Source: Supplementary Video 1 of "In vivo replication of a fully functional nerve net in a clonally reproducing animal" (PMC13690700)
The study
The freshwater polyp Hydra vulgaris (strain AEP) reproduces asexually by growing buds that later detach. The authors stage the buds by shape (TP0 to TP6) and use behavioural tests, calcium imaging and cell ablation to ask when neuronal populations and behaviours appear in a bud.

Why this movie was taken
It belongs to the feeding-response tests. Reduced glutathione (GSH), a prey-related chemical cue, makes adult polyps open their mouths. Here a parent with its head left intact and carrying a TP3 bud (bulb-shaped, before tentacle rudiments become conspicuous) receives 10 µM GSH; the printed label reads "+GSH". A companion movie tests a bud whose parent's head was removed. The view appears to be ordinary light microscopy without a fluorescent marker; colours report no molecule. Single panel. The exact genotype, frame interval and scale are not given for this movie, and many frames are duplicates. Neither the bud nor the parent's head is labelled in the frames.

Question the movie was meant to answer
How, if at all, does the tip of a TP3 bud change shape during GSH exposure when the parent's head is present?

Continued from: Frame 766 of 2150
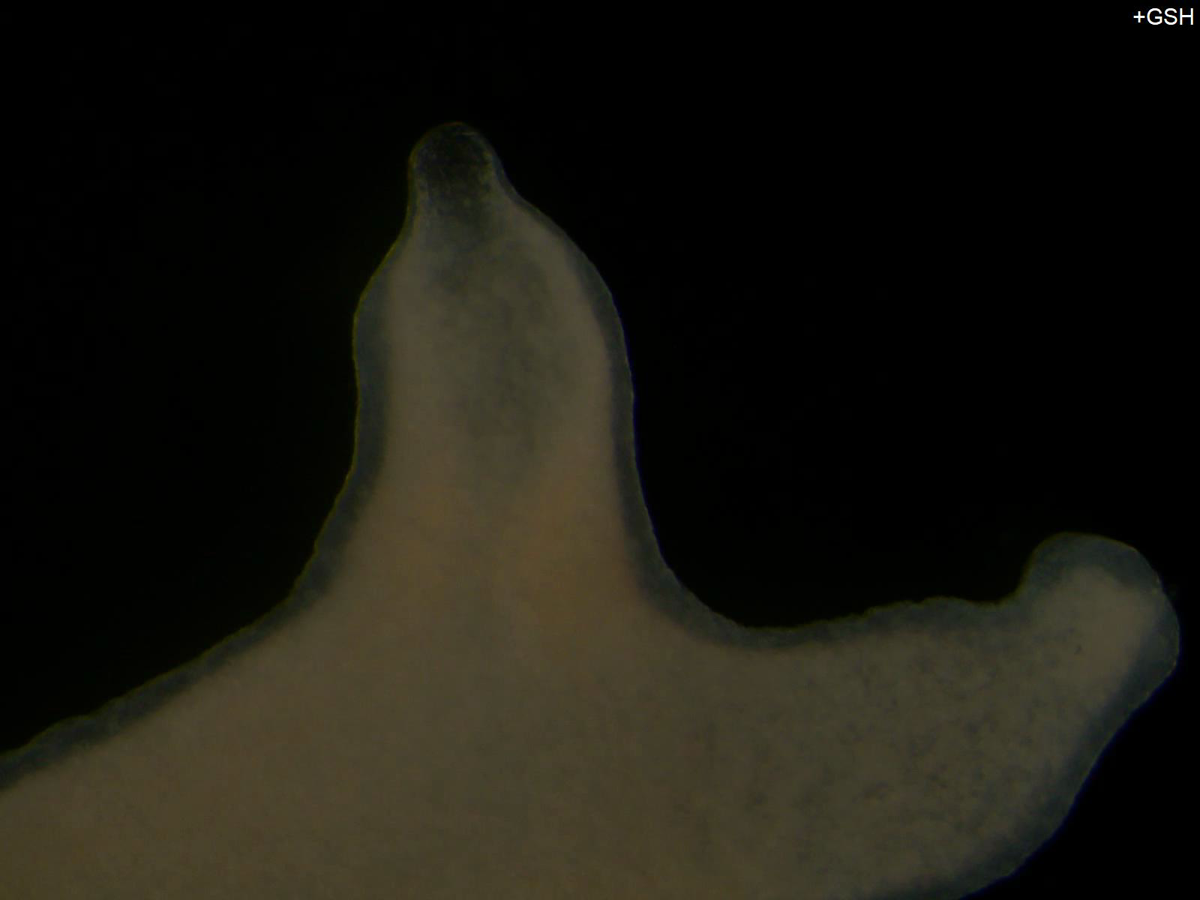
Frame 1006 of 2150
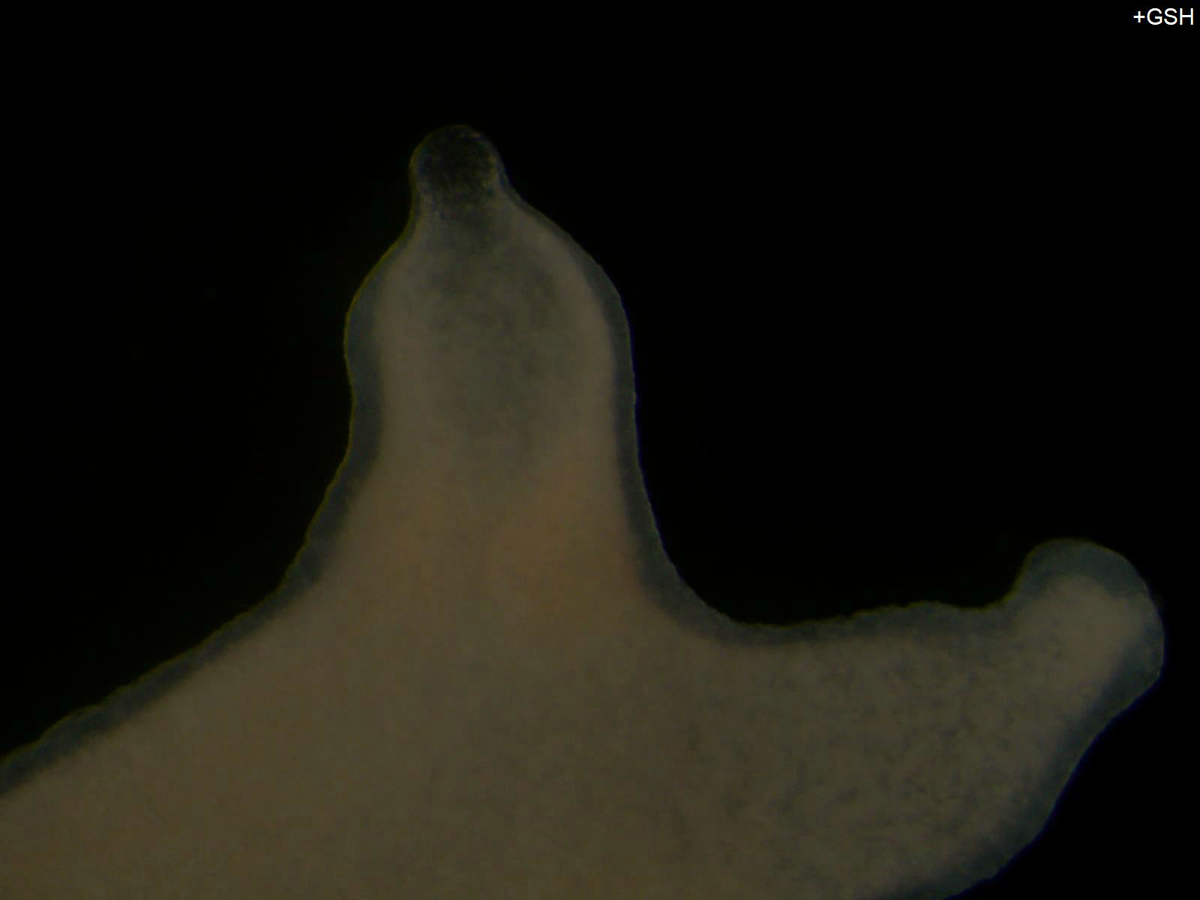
The upper bud now swells on both sides of the neck, which itself holds. The shoulder below the nipple bulges outward on both sides, widening by about 7%, while bud height falls by about 1%. The mottled region inside it becomes rounder and more distinct, as expected if gastric fluid is collecting there and spreading the endoderm. The knob side of the parent draws steadily toward the bud again by a small amount, so renewed parental shortening may be pushing fluid into the bud, although a slight turn would look similar.

The nipple's summit grows blunter and broadens by a similar fraction, while the neck keeps its width and looks sharper because tissue above and below it swells. Shared pressure could inflate both summit and shoulder; what resists is the neck, where sustained tone in circumferential endodermal fibres is a plausible cause. The rim over the summit becomes very thin and faint, which fits stretched apical tissue, but it remains continuous with no visible mouth opening, so GSH has still not produced an adult-type response.

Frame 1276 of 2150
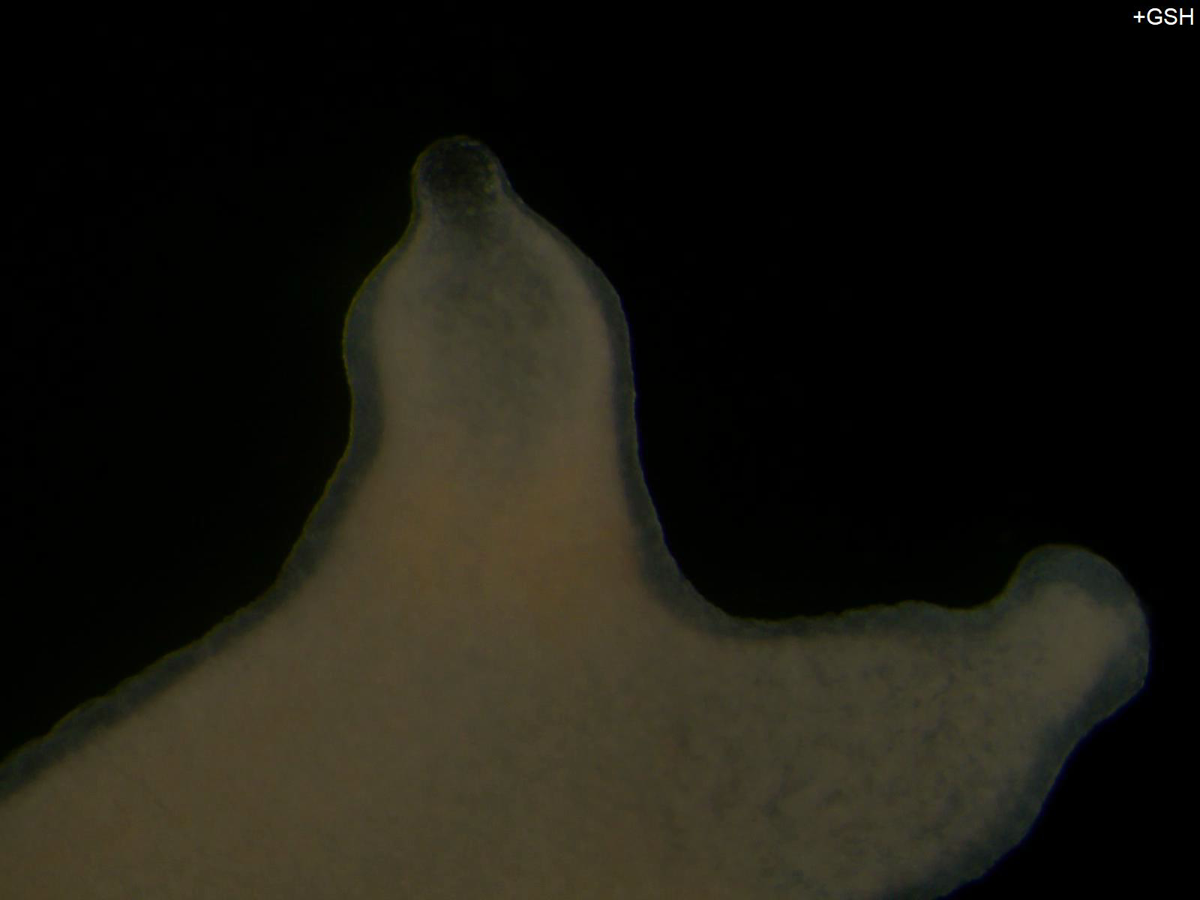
The bud's apex slowly sinks into the column below it while the parent shortens. The bud loses 2 to 3% of its height: its tip sinks and the base beside the knob rises by a similar small amount. The shoulder and upper bud keep both position and width, so the tip's descent is a shortening of the nipple itself. The knob side continues its steady creep toward the bud, and the parental wall beneath the knob bends more sharply inward, so this part is deforming as well as shifting. Low, sustained tone in ectodermal longitudinal fibres of the parent and of the bud's apex would explain this, and it is too gradual for a contraction burst.

The nipple changes form as it lowers. Its summit flattens, its lower part broadens, and the neck becomes a little shallower on the knob side while persisting opposite. The interior stays dark, which suggests a lasting thinning or withdrawal of the endoderm. The faint rim over the summit brightens slightly and shows no clear gap. GSH has still not produced a recognisable mouth opening.

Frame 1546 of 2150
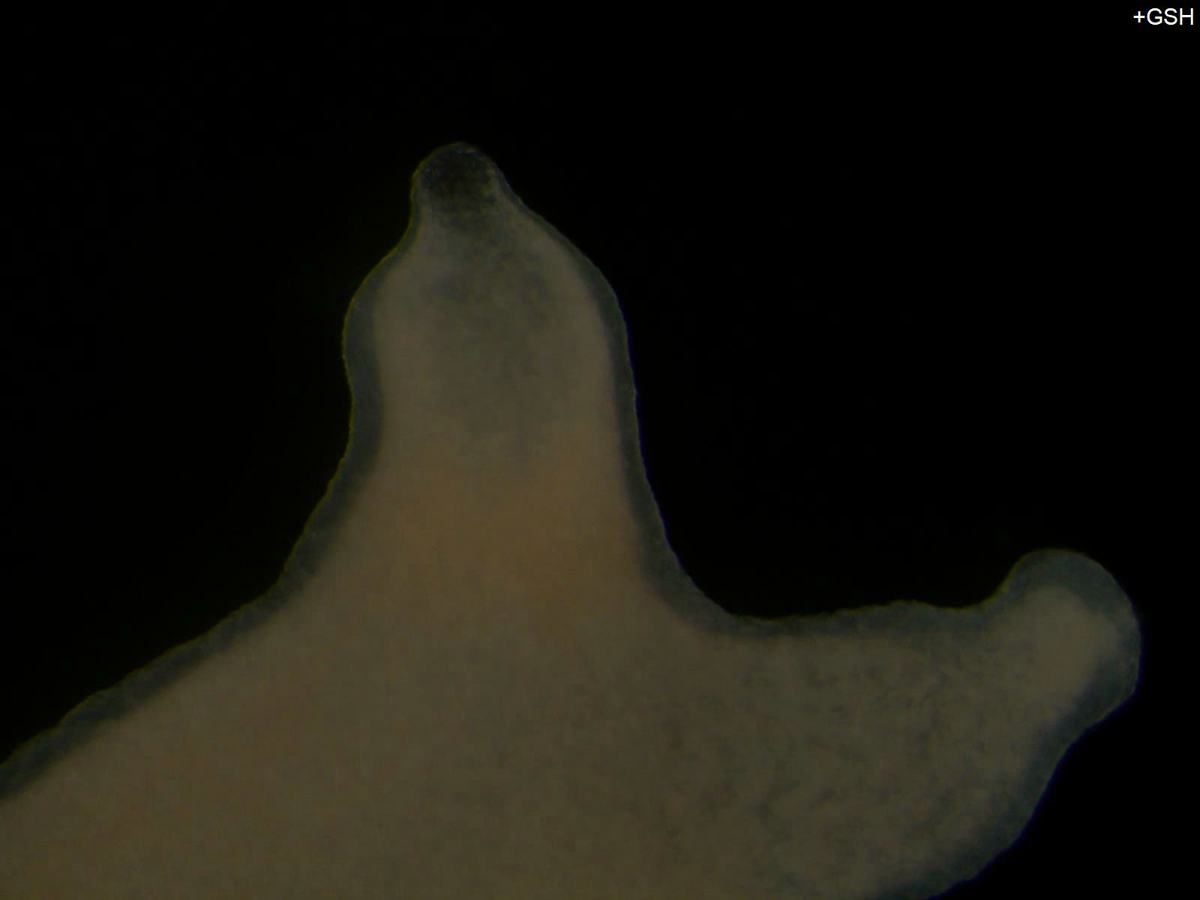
The parent's slow shortening continues, and the bud's apex keeps settling into the shoulder below it. The tip drops by 1 to 2% of bud height while the shoulder and mid-column hardly change position or width, so most of the loss lies in the nipple itself. The summit narrows toward a taper while the level of the neck broadens slightly. The neck becomes shallower on the side facing the knob, giving a straighter slope there, but persists on the opposite side. Circumferential endodermal tone may be easing at the neck, or ectodermal fibres along the apex may be shortening it; a slight tilt could also mimic this.

The interior of the apex stays dark, so the endodermal thinning or withdrawal outlasts part of the shape change and need not share its cause. The mottled core lower in the bud brightens slightly, as if endoderm were thickening or fluid leaving there. The knob still creeps toward the bud, without any abrupt contraction. The apical rim remains continuous, so an adult-type GSH mouth opening is still not seen.

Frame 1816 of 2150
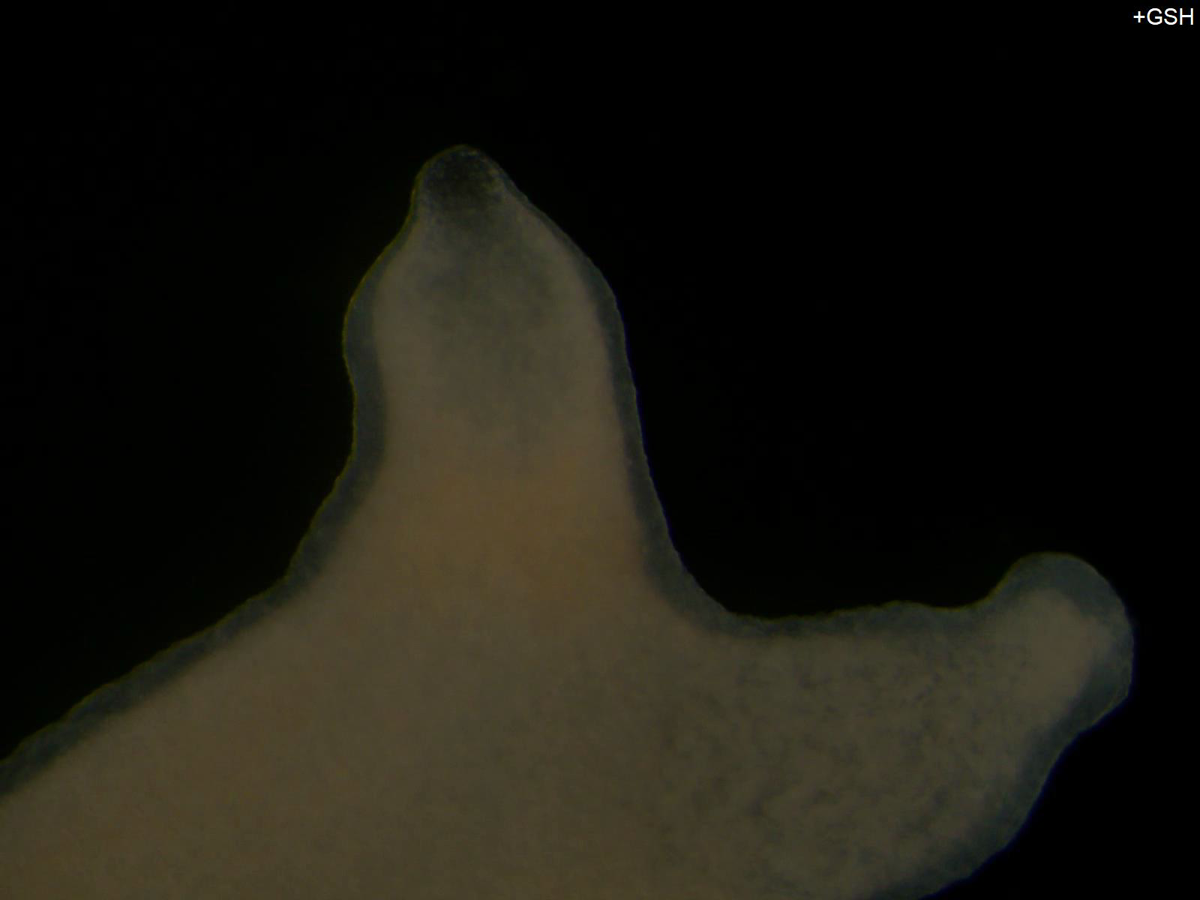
The bud's height has nearly settled, but its apex is still losing its neck. The parent keeps shortening at a low rate, while bud height falls by less than 1%. The knob still edges toward the bud, but the shoulder no longer swells. Instead it draws in a trace on the knob side, and the opposite wall moves slightly inward lower down. Narrowing without lengthening suggests a little gastric fluid leaving the bud, or mild circumferential endodermal tone, although a small turn could also do it. Parental shortening therefore does not simply inflate the bud, as I suggested earlier.

The apex continues its gradual change toward a cone: its summit keeps its width while the level of the neck broadens by about 10%. The knob-side flank runs almost straight into the shoulder, while a shallow neck remains opposite. Easing circumferential tone at the neck would do this. The dark interior persists and blends more with the mottled core below, so the endoderm has not visibly refilled the tip. With an unbroken rim and no outward flare, the apex still shows no adult-type GSH mouth opening.

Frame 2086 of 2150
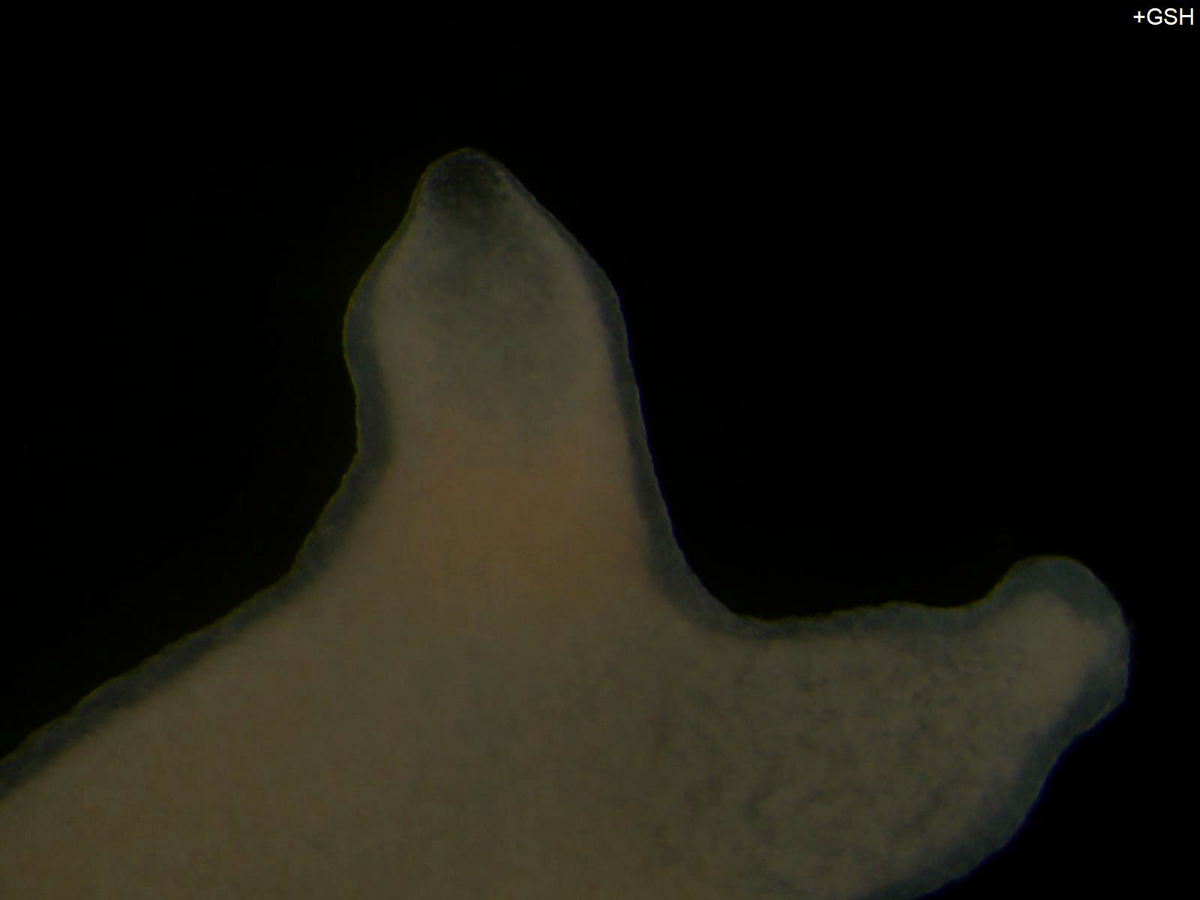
The bud's apex completes most of its change from a necked nipple to a blunt cone, while its column hardly shortens. The neck on the side away from the knob, the last to persist, smooths into an almost straight slope, the level of the former neck broadens by about another 10%, and the tip sinks by less than 1% of bud height. Easing circumferential endodermal tone would explain a fading neck. Both column walls shift slightly toward the knob, and the knob creeps toward the bud, so some tilt or turning may contribute.

The dark apical interior persists and tapers down into the mottled core, so endoderm has not visibly refilled the tip. Nor has the apex regained its original outline: the cone is blunter, more centred and roughly half as broad again near its summit as at the start. The neck and the darkening therefore probably have partly separate causes. Across the movie, the apex has slowly remodelled under GSH with its rim unbroken: no adult-type mouth opening is visible. Without a pre-GSH baseline, neither GSH nor the parent's head can be named as the cause; a headless parent with a bud of the same stage is the needed comparison.

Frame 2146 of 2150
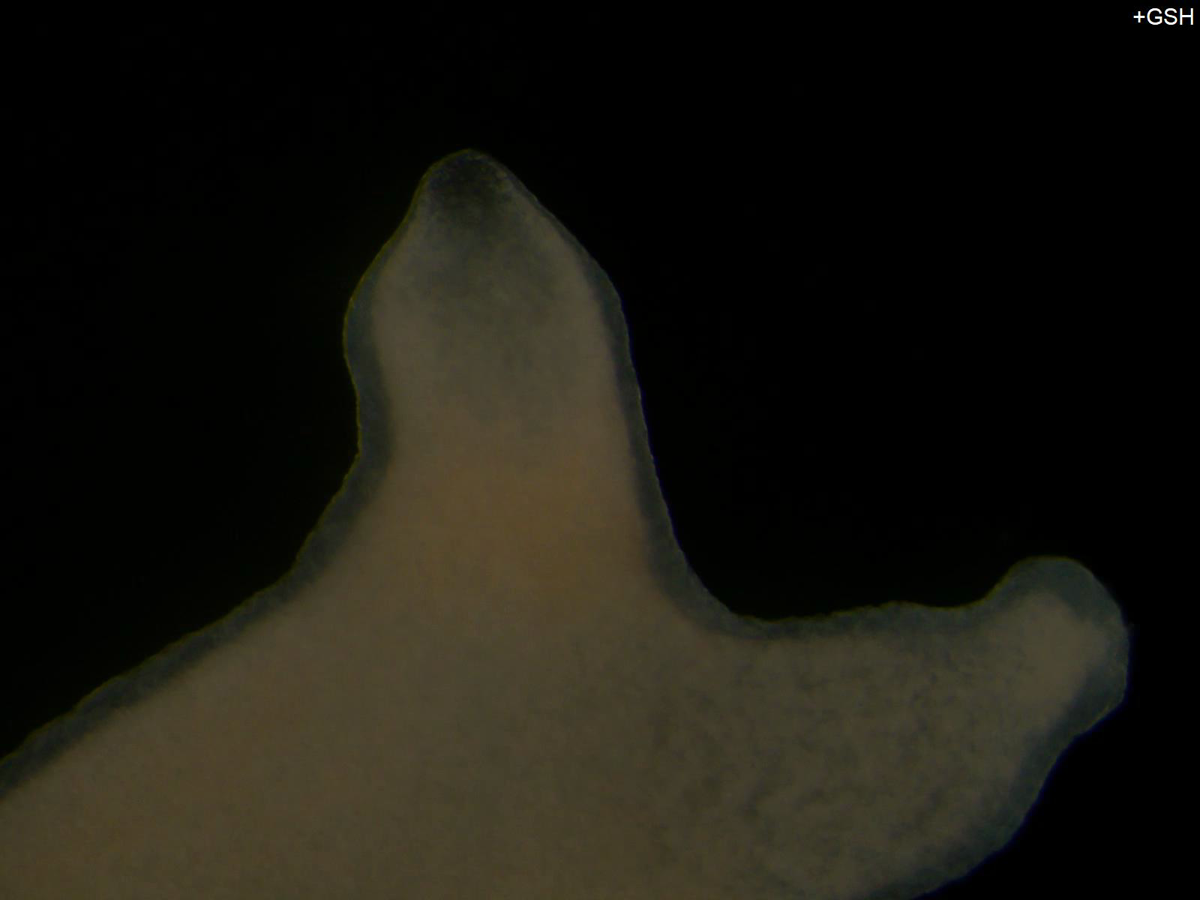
Bud and parent nearly hold their shape to the end of the recording. The apex stays a closed, blunt cone with its dark interior intact. The last trace of its neck still fades, broadening the cone's base by about 2%, while the parent's knob scarcely moves. Epithelial muscle tone and cavity pressure therefore seem to be roughly in balance, and no late contraction or mouth opening appears. This stretch is short, so it cannot show that the slow remodelling has truly ended.

The persistent dark interior means that whatever thinned, spread or withdrew the endoderm at the tip has not reversed within the movie. The outline has lost its neck, but it has not gone back to the narrow, off-centre point of the start. The TP3 tip is thus deformable, but its slow course under GSH does not show the wide opening known from adult heads. Whether the parent's head shapes this behaviour cannot be judged from this animal alone.

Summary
A Hydra bud and its parent share a gastric cavity and two epithelial layers that also act as muscle, so local muscle tone and shared fluid pressure together set the bud's shape. GSH is marked as present throughout. Up to about frame 126 the parent shortened slowly while the bud's apex stayed a pointed, off-centre cone. Between about frames 180 and 590 the bud lengthened by roughly a fifth and also widened as the parent re-extended, which fits muscle relaxation with fluid filling. From about frame 340, after this lengthening had begun, light-scattering tissue, probably endoderm, thinned or withdrew from the apex, which became a rounded, necked nipple with a thin summit rim by frame 766. Later the parent shortened again and the bud lost about a third of its added length, mostly by frame 1546 and mainly within the nipple, but kept its extra width. By frames 2086 to 2146 the neck had smoothed into a blunt cone, broader and more centred than at the start. The dark interior remained.

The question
During GSH exposure the TP3 bud's tip changes slowly from a pointed cone (frames 1 to 346) to a rounded dome (frame 496), a necked, clear-walled nipple (frames 766 to 1276), then a blunt cone with a persistently dark interior (frames 2086 to 2146). The summit rim is thinnest and faintest around frames 886 to 1100. The authors title the movie a mouth opening response, and this blunting, thinning and clearing of the apex may be what they mean. Yet the rim looks continuous in silhouette throughout, and I see no wide, adult-type gap, though a small one facing away from the view cannot be excluded. The movie answers how the tip changes shape clearly, but what causes the change only partly. It has no pre-GSH baseline, the parent's head lies out of view (the visible knob is probably its foot), and shared pressure could contribute. The companion headless-parent movie is listed as TP3 but its own label reads TP5, and its bud has corners that look like tentacle rudiments. Its apex brightens under GSH instead of darkening, but with a different stage and changing magnification it cannot isolate the head's effect. Attribution needs untreated and stage-matched headless controls.

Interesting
First, the apical interior stayed dark after the neck faded and the bud shortened, while the mottled column below regained about half of its lost brightness. Endoderm may have thinned or withdrawn at the tip, perhaps as an early hypostome movement. I am confident of the darkening, but not of its cause; a layer-specific membrane reporter imaged in depth, with and without GSH, would test it.

Second, bud and parent broadly lengthened and shortened together, while the bud's added width remained. They may share muscle tone or fluid, with circumferential endodermal fibres staying relaxed in the bud's column although the neck was drawn in. My confidence is moderate, since turning could mimic parental shortening. Calcium imaging of both epithelia, or tracking injected beads in the cavity, would separate these.

Third, the one-sided flank bulge was present at the start, softened during the bud's early widening, and was distinct again from about frame 1006 to the end. It could be an early tentacle rudiment or just locally thick ectoderm. My confidence is low; following the bud to TP4 or later, or staining a tentacle marker, would decide.

